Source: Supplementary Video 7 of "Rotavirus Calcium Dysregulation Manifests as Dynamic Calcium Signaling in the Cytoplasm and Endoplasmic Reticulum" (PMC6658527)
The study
The authors make cell lines and human intestinal enteroids that stably express genetically encoded calcium sensors, infect them with rotavirus, and use long live imaging to follow calcium in single cells during infection.

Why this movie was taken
It follows the endoplasmic reticulum (ER) during infection. The cells are MA104 (African green monkey kidney) co-expressing a red cytosolic calcium sensor, R-GECO1.2 (not shown here), and GCEPIAer, a green sensor targeted to the ER. Only the green channel is shown; GCEPIAer is brighter when ER calcium is higher and dimmer when it is lower. Cells were infected with rotavirus strain SA114F (MOI 1); no uninfected panel is described. The movie is a 2 x 2 layout of four fields. Widefield epifluorescence, stated as 1 image per 30 s, from about 2 to 15 h post-infection. The printed clock (0.0 to 13.3 hours) counts from the start of acquisition, not from infection. Each panel has a scale bar; its length is not stated.

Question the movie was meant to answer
Does the green ER sensor signal change in individual cells during infection, in brightness or in where it is found, and when?

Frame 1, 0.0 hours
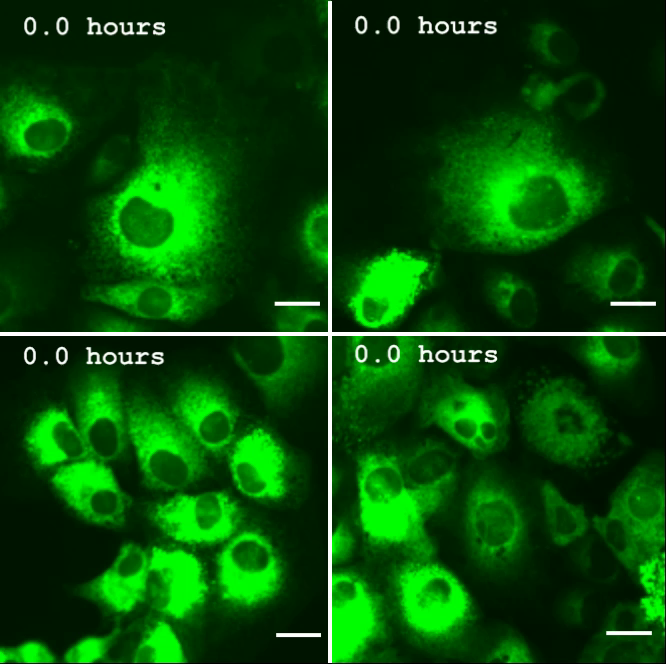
These MA104 kidney epithelial cells, about 2 h after rotavirus was added, still hold calcium in an ER spread in the usual way: GCEPIAer signal is dense around each nucleus, thins into a grainy network toward the cell edge, and leaves the nucleus dark apart from haze from ER above and below it.

In resting cells, SERCA pumps load the ER with calcium to hundreds of micromolar, against roughly 100 nM in the cytosol, while leak and IP3 receptors let it out and store-operated entry refills it. Rotavirus is known to exploit this compartment. Its glycoprotein NSP4 is made in the ER membrane, where it acts as a calcium-conducting viroporin, and immature particles bud into the ER from neighbouring viroplasms. The movie therefore asks whether and when single cells lose stored calcium or rearrange their ER.

Cells already differ greatly in brightness, probably through sensor expression and cell thickness as much as calcium, so each must be compared with itself; in the brightest, saturation could hide early losses. A few cells look atypical, including one with beaded peripheral signal, but this early that is more likely pre-existing variation than infection. At MOI 1, about a third of cells should escape the initial infection, and nothing here identifies which.

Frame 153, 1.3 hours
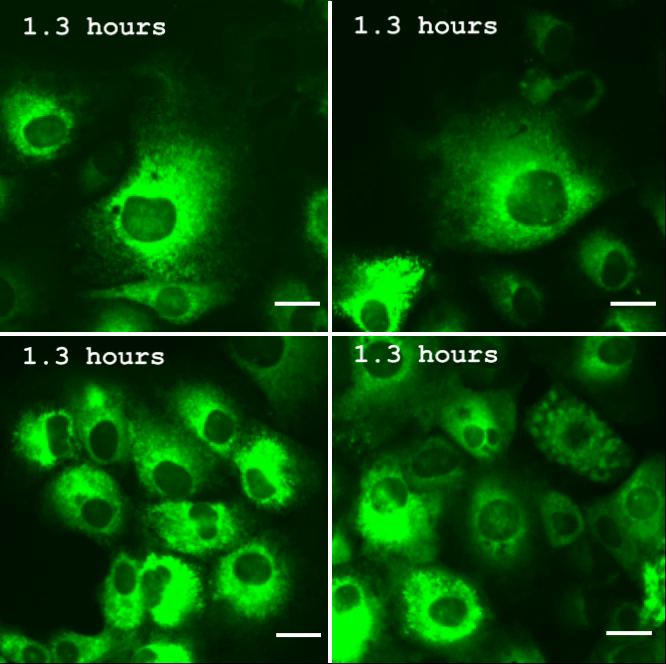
At roughly 3.3 h post-infection, most cells still keep their calcium-loaded ER around the nucleus, and none shows an abrupt emptying. GCEPIAer instead fades gradually in many cells across the fields, most clearly in the clustered ones, where the ER's grainy texture emerges as saturation eases. That could be a small loss of stored calcium, through early NSP4 leak for example, but a slow, shared decline after some 160 exposures fits photobleaching at least as well, and cell spreading would thin the signal too. Without an uninfected panel, the two cannot be separated.

The cell with beaded peripheral signal stands out: its ER has progressively coarsened into separate blobs throughout the cytoplasm. My earlier reading of this as mere pre-existing variation was too static. Its ER is probably swelling or fragmenting, but it began so early that stress unrelated to rotavirus remains likely. Elsewhere cells crawl and change shape, and ER gathers into a bright clump at one clustered cell's outer end.

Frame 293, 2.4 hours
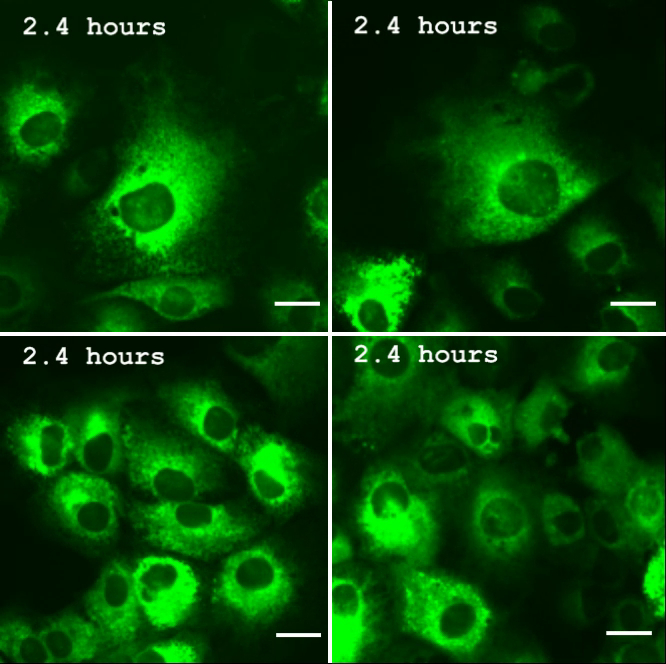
At about 4.4 h post-infection, the beaded cell appears to have divided. Its ER blobs merge into smoother signal by 1.7 hours; the cell then elongates with ragged, blebbing edges by 1.9 hours and separates into two bodies by 2.1 hours. Both persist to 2.4 hours, each with a nucleus-like gap in its ER. Separation within about 25 minutes fits anaphase and cytokinesis, although chromosomes are unlabelled and a stressed cell tearing apart is not excluded. My earlier suggestion that its ER was failing now looks too pessimistic: the beading was reversible, perhaps linked to preparation for division, though its cause remains unknown.

Elsewhere, cells keep a calcium-loaded perinuclear ER, with no abrupt loss of GCEPIAer signal. In the cluster, ER gathers beside some nuclei while another cell spreads, so local brightness is following ER redistribution and cell shape. Viral proteins, including NSP4, are probably being made by now, but any leak is either too small to see or balanced by SERCA and store-operated entry.

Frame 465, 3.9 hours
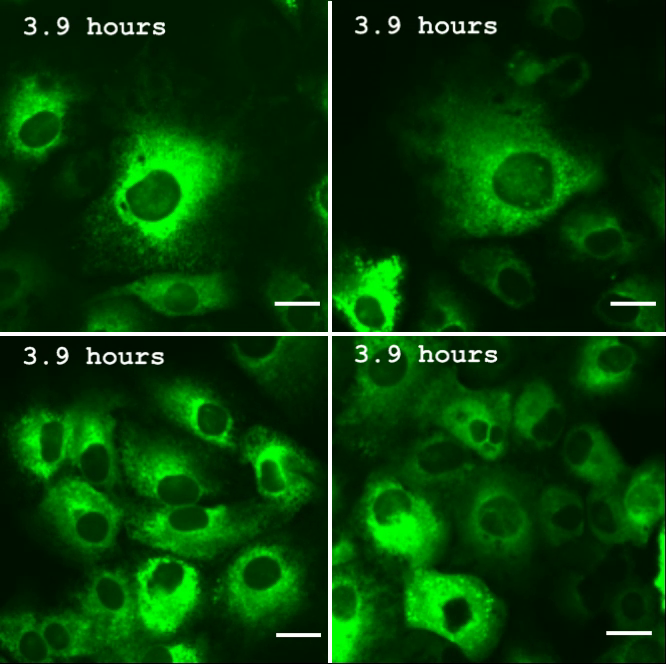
By about 5.9 h post-infection, one cell's ER abruptly releases stored calcium. This very bright cell, on the cluster's edge away from the one with the early ER clump, loses about a third of its GCEPIAer signal in some ten minutes, from about 3.5 to 3.6 hours, then falls and partly recovers repeatedly every few minutes. Its outline and nucleus hardly change over the drop and adjoining cells stay level, so calcium release fits better than ER spreading, bleaching or focus. Repeated release against SERCA refilling is the likely mechanism; NSP4 leak is a plausible trigger, but nothing here marks infection.

The two bodies left by the apparent division have respread, each with a smooth nuclear outline and continuous, calcium-loaded ER. That supports completed mitosis over a stressed cell tearing apart. A bright neighbour may be following: its grainy ER smooths after about 3.2 hours, while the nucleus becomes hazy and then, by 3.6 to 3.9 hours, a darker, ragged-edged gap. Nuclear envelope breakdown is my guess.

Elsewhere GCEPIAer drifts down slowly, while one large isolated cell's ER draws in and brightens around its nucleus.

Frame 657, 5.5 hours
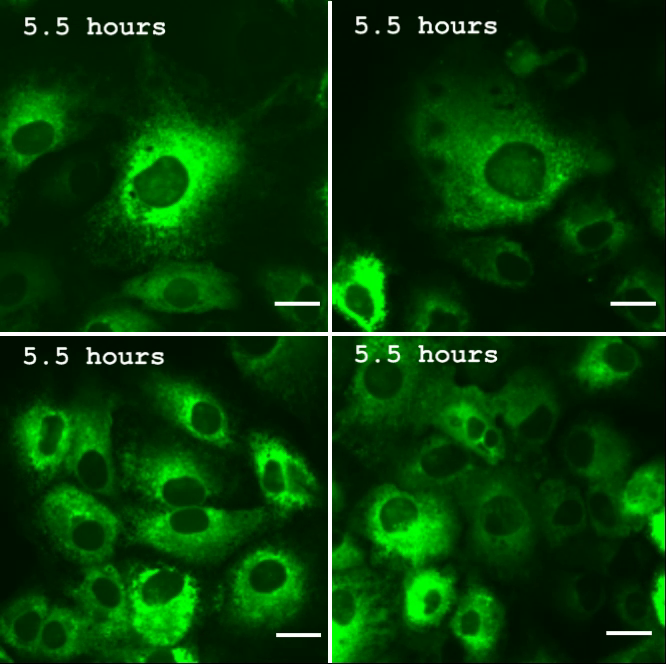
At about 7.5 h post-infection, the second bright cell completes division with its ER still full of calcium. The dark gap persists to 4.1 hours, stretches into a dumbbell as the cell pinches by 4.4 hours, and is shared between two separate bodies by 4.7 hours. This strongly supports nuclear envelope breakdown: the spindle and chromosomes were probably excluding ER. Both daughters then round up clear nuclear outlines. One becomes compact and much brighter by 5.5 hours, perhaps because it is thicker or inherited more ER.

The cluster-edge cell that released calcium settles and regains a little signal by 5.5 hours, so SERCA is still refilling part of its store. Among the dimmer crowded cells, a large one has lost about a third of its perinuclear signal since 3.2 hours, faster than its field as a whole, and faint GCEPIAer rings appear beside it by about 5 to 5.5 hours. Falling stored calcium before ring formation fits infection, though the ring-bearing ER cannot be assigned with certainty to that cell.

The large, flat cell develops several dark, ER-free patches in its outer cytoplasm. Vacuoles, or gaps in a thinning ER sheet, are likely. Its perinuclear ER stays filled.

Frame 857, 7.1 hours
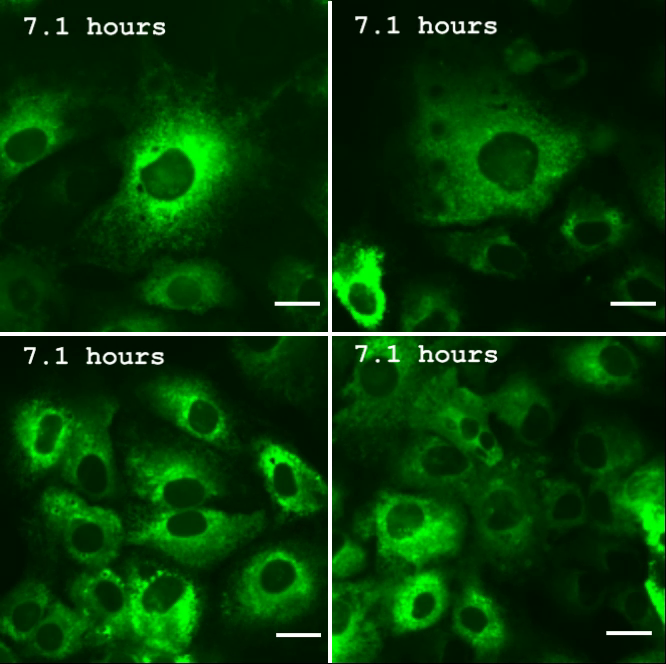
At about 9.1 h post-infection, ER remodelling becomes clearer than further calcium loss. In the dense cluster, two neighbouring cells gather GCEPIAer signal into bright beads and small ring-like bodies at their edges, already starting in one by about 5 hours and clear in both after 6. A nearby cell's ER also turns vesicular, and the edge cell that earlier released calcium now opens small dark vacuoles, so in that cell calcium release came before ER remodelling. Among the dimmer crowded cells, the faint rings sharpen into distinct GCEPIAer-bright circles by about 6.3 hours. Dilated ER fits this pattern, and NSP4 is known to move to membranes associated with viroplasms during infection (PMC10790754). However, the beading seen earlier was reversible in a cell that then divided, so stress or normal remodelling remains possible. The beads may be concentrated membrane and sensor, not extra calcium.

The compact bright cell, probably the recent daughter, spreads and dims while its nucleus widens. This supports thickness as a main cause of its earlier brightness. The large flat cell keeps several rounded dark patches, favouring vacuoles over transient gaps. Elsewhere the fading stays slow, without abrupt whole-ER loss in this interval.

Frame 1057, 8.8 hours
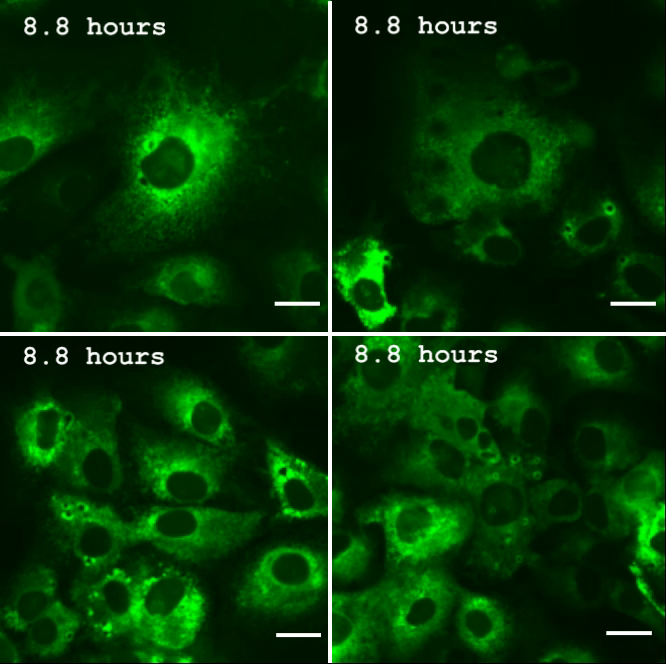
At about 10.8 h post-infection, the large isolated cell has lost about a third of its ER signal in under an hour. From 7.1 to 7.8 hours its GCEPIAer falls across nucleus-adjacent and peripheral ER together, then recovers only slightly, while the other fields barely change. That speed does not fit bleaching, and the ER keeps its shape, so stored calcium has probably drained and SERCA has refilled only part of it. The large flat cell also shows brief releases, one near 7.3 hours removing nearly a fifth within minutes and largely recovering, another near 7.7 hours recovering poorly. NSP4 leak or IP3 receptor opening could each cause these falls.

ER also wraps around rounded, sensor-free bodies in more cells. One small cell beside the large flat cell builds bright rings next to its nucleus, visible from about 7.3 hours, and its neighbour shows a fainter one. Rings also sharpen at one end of a clustered cell and among the dimmer crowded cells. In the large isolated cell, a dark body present beside the nucleus since the start gains a brighter rim, so that one probably began as a vacuole. Viroplasms wrapped in NSP4-bearing ER are plausible for the rest, but no viral marker identifies them.

The two beaded neighbours stay beaded without dividing.

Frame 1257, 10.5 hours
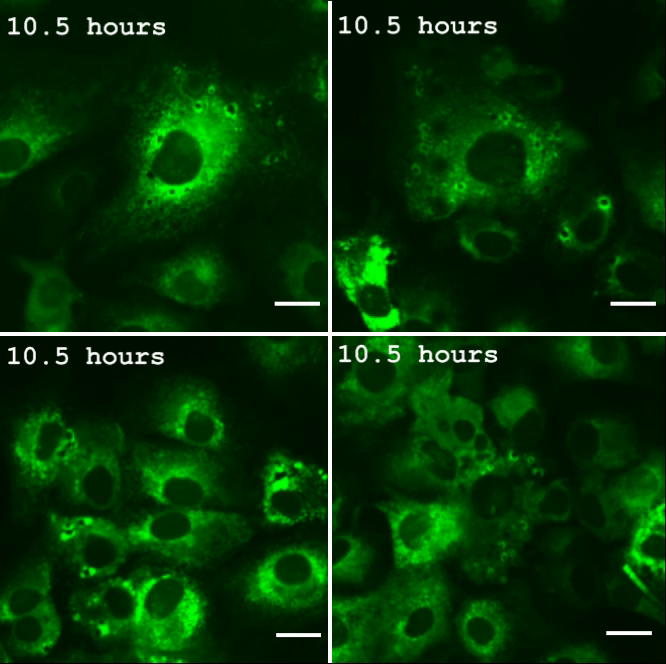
At about 12.5 h post-infection, ER remodelling reaches the large cells, after their stored calcium has fallen. From about 9 to 9.9 hours, the large isolated cell and the large flat cell build many small GCEPIAer-bright rings and curls, near the nucleus and far out in the cytoplasm, and these are distinct by 10.5 hours. Photobleaching cannot create local brightening, so ER membrane and sensor are probably gathering around sensor-free bodies, though locally higher calcium remains possible. The isolated cell's overall ER signal has not recovered from its earlier drop, so in both cells rings follow calcium loss. Similar rings across all four fields make viroplasms enclosed by NSP4-bearing ER more plausible, but vacuoles or stress are not excluded.

In the cluster, the ringed cell's ER thickens into bright clumps around its dark bodies. The vacuolated cell goes further: by 10.5 hours its ER breaks into separate bright beads, with dim cytoplasm between, perhaps an early cytopathic change. Another clustered cell with mostly smooth perinuclear ER gains a few small rings at its lower edge by 10 to 10.5 hours. A large cell among the crowded ones now has little perinuclear ER signal left, with rings around it, so its store may be low. Several neighbours keep smooth ER, consistent with uneven infection.

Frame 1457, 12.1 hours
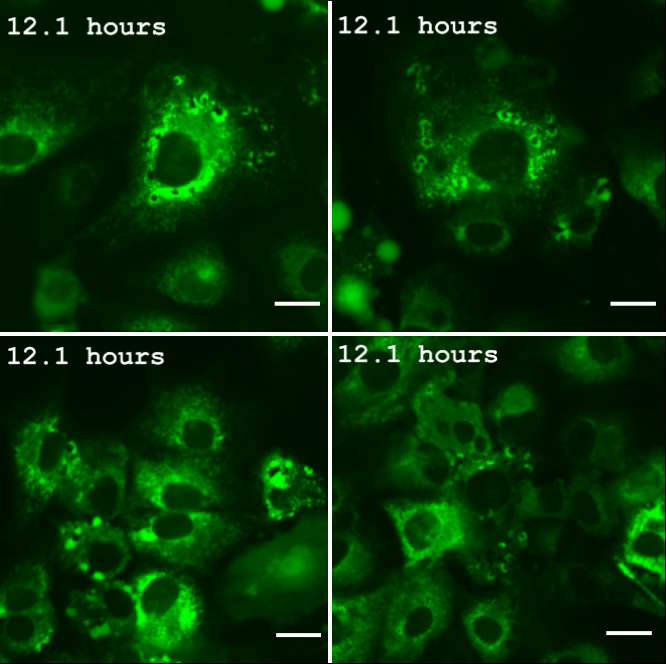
At about 14.1 h post-infection, cells release ER calcium abruptly and some then die. In the crowded field at 11.1 hours, several adjoining cells lose signal together within about 90 seconds, up to nearly 40% in one, then largely refill over roughly 15 minutes without changing shape. This resembles an intercellular calcium wave: infected cells are known to release ADP, which opens ER IP3 receptors in neighbours through P2Y1 (PMC10790754).

The very bright cell beside the large flat cell drops sharply at 11.4 to 11.5 hours, refills and drops repeatedly for about 20 minutes, then breaks into round bodies from about 11.8 hours. A dim beaded cell in that field loses its organised ER at about 11.1 hours. In the cluster, another cell's ER signal falls by about a quarter within 90 seconds near 11.65 hours and its ER breaks into beads; by 11.75 hours signal is diffuse, then fills the nucleus. Its ER or plasma membrane has probably ruptured. It already had a few small rings, so it was not free of remodelling. Adjoining cells dip with it and recover, as a signal from the dying cell would predict.

In the surviving large cells, rings sharpen while the ER between and beyond them fades. One small cell's ring collapses into clumps.

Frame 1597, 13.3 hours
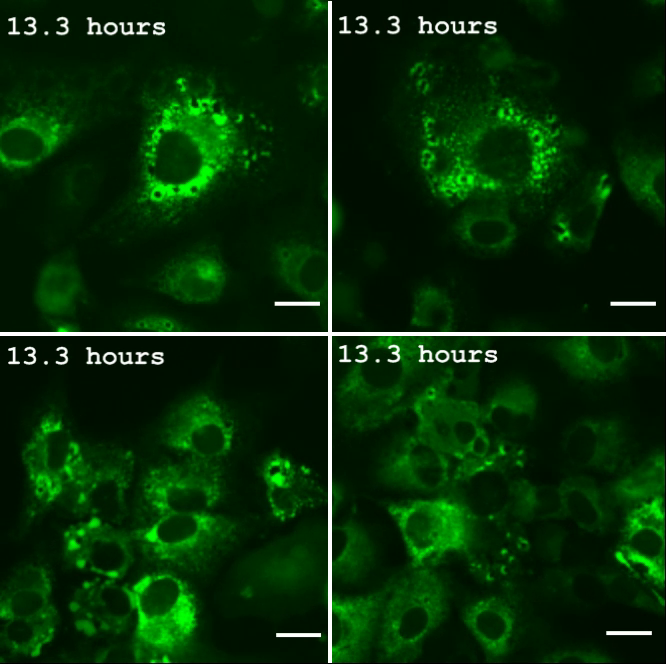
At about 15.3 h post-infection, ER calcium release, remodelling and death continue cell by cell. In the cluster, a central cell whose perinuclear ER had looked smooth dims after about 12.7 hours, then loses about 30% of its signal within 90 seconds at 13.0 hours. It largely refills over 15 minutes, drops again at 13.2 hours, and its ER turns granular as the nuclear edge blurs. The adjoining cell dips with the first release. Such fast, partly reversible falls point to calcium release from stores that SERCA can still refill. The beaded, vacuolated edge cell also drops at 12.2 hours and does not recover. The cell above the central one gains small vesicles or vacuoles beside its nucleus, and a cell at the cluster's edge forms clearer rings.

The diffuse cell loses about half its signal from 11.8 to 13.2 hours, as expected if freed sensor escapes through a ruptured plasma membrane. The dead cell's round bodies become faint by 12.7 hours, by leaking or floating away.

In the large cells, rings persist and crowd together, favouring stable structures such as NSP4-membrane-enclosed viroplasms, though vacuoles remain possible. Overall, slow dimming shared by all fields may include bleaching, but the abrupt, cell-shaped drops cannot be bleaching; their cause is not marked here.

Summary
SERCA pumps normally load the ER with calcium, while leak and IP3 receptors drain it and store-operated entry refills it; rotavirus NSP4 is known to add a leak. At the start (about 2 h post-infection), most MA104 cells hold a calcium-loaded ER around the nucleus. GCEPIAer then declines slowly in all fields, and some cells lose it abruptly: a cluster-edge cell drops about a third at 3.5-3.6 hours, and the large isolated cell about a third at 7.1-7.8 hours, with little recovery. Two cells appear to divide, at about 1.7-2.1 and 3.6-4.7 hours. From about 5 hours, ER in some cells gathers into beads and small rings, which spread to more cells by 8 hours and to the large cells from about 9 hours, while the ER between them fades. NSP4-bearing ER around viroplasms is a plausible cause, but vacuoles or stress are not excluded. Late on, neighbouring cells release ER calcium together and refill (11.1, 11.7, 13.0 hours), and some cells rupture or break up at about 11.1-11.8 hours. By 13.3 hours, cells range from beaded or ringed to nearly normal.

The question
Yes for the changes, only partly for their cause. GCEPIAer changes location: comparing 7.1, 10.5 and 13.3 hours, the large isolated and large flat cells go from mostly even ER to crowded bright rings and clumps. Brightness falls in two ways. A slow decline is visible by 1.3 hours and could include bleaching, spreading and thinning. Sudden drops confined to single cells or contiguous groups, often partly refilling within minutes, fit ER calcium release and not bleaching. In the isolated, flat and cluster-edge cells, drops precede rings or vacuoles; the authors' legend likewise describes viroplasm-associated membranes following the ER calcium decrease. In the companion movie (Supplementary Video 6), mock cells stay nearly constant, bright ones dimming about 8% over 12 hours, and form no comparable rings, although they were imaged four times less often. This supports an infection effect, but here no marker identifies infected cells or NSP4.

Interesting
1. ER forms bright rims around sensor-free bodies, both perinuclear and peripheral (10.5, 13.3 hours). They could be viroplasms wrapped in ER or swollen vacuoles; one body was present from the start. I am confident of the rearrangement, unsure of its identity. Test: tag NSP2 or NSP5 live, then stain NSP4, and add a calcium-insensitive ER marker to separate calcium from sensor crowding.

2. Adjoining cells lose ER signal together within about 90 seconds and refill, once beside a dying cell. Infected cells are known to trigger such waves through ADP, P2Y1 and IP3 receptors (PMC10790754). I am confident of the shared drops, moderately of calcium release, and unsure of the messenger. Test: image the cytosolic sensor too, and block P2Y1.

3. The probable daughters of both dividing cells keep fairly smooth ER to the end. Their parents may have escaped early infection, or division may have delayed remodelling. Confidence is low: there were only two divisions. Test: track many divisions with a viral reporter and a chromosome label, beside mock-infected cells.

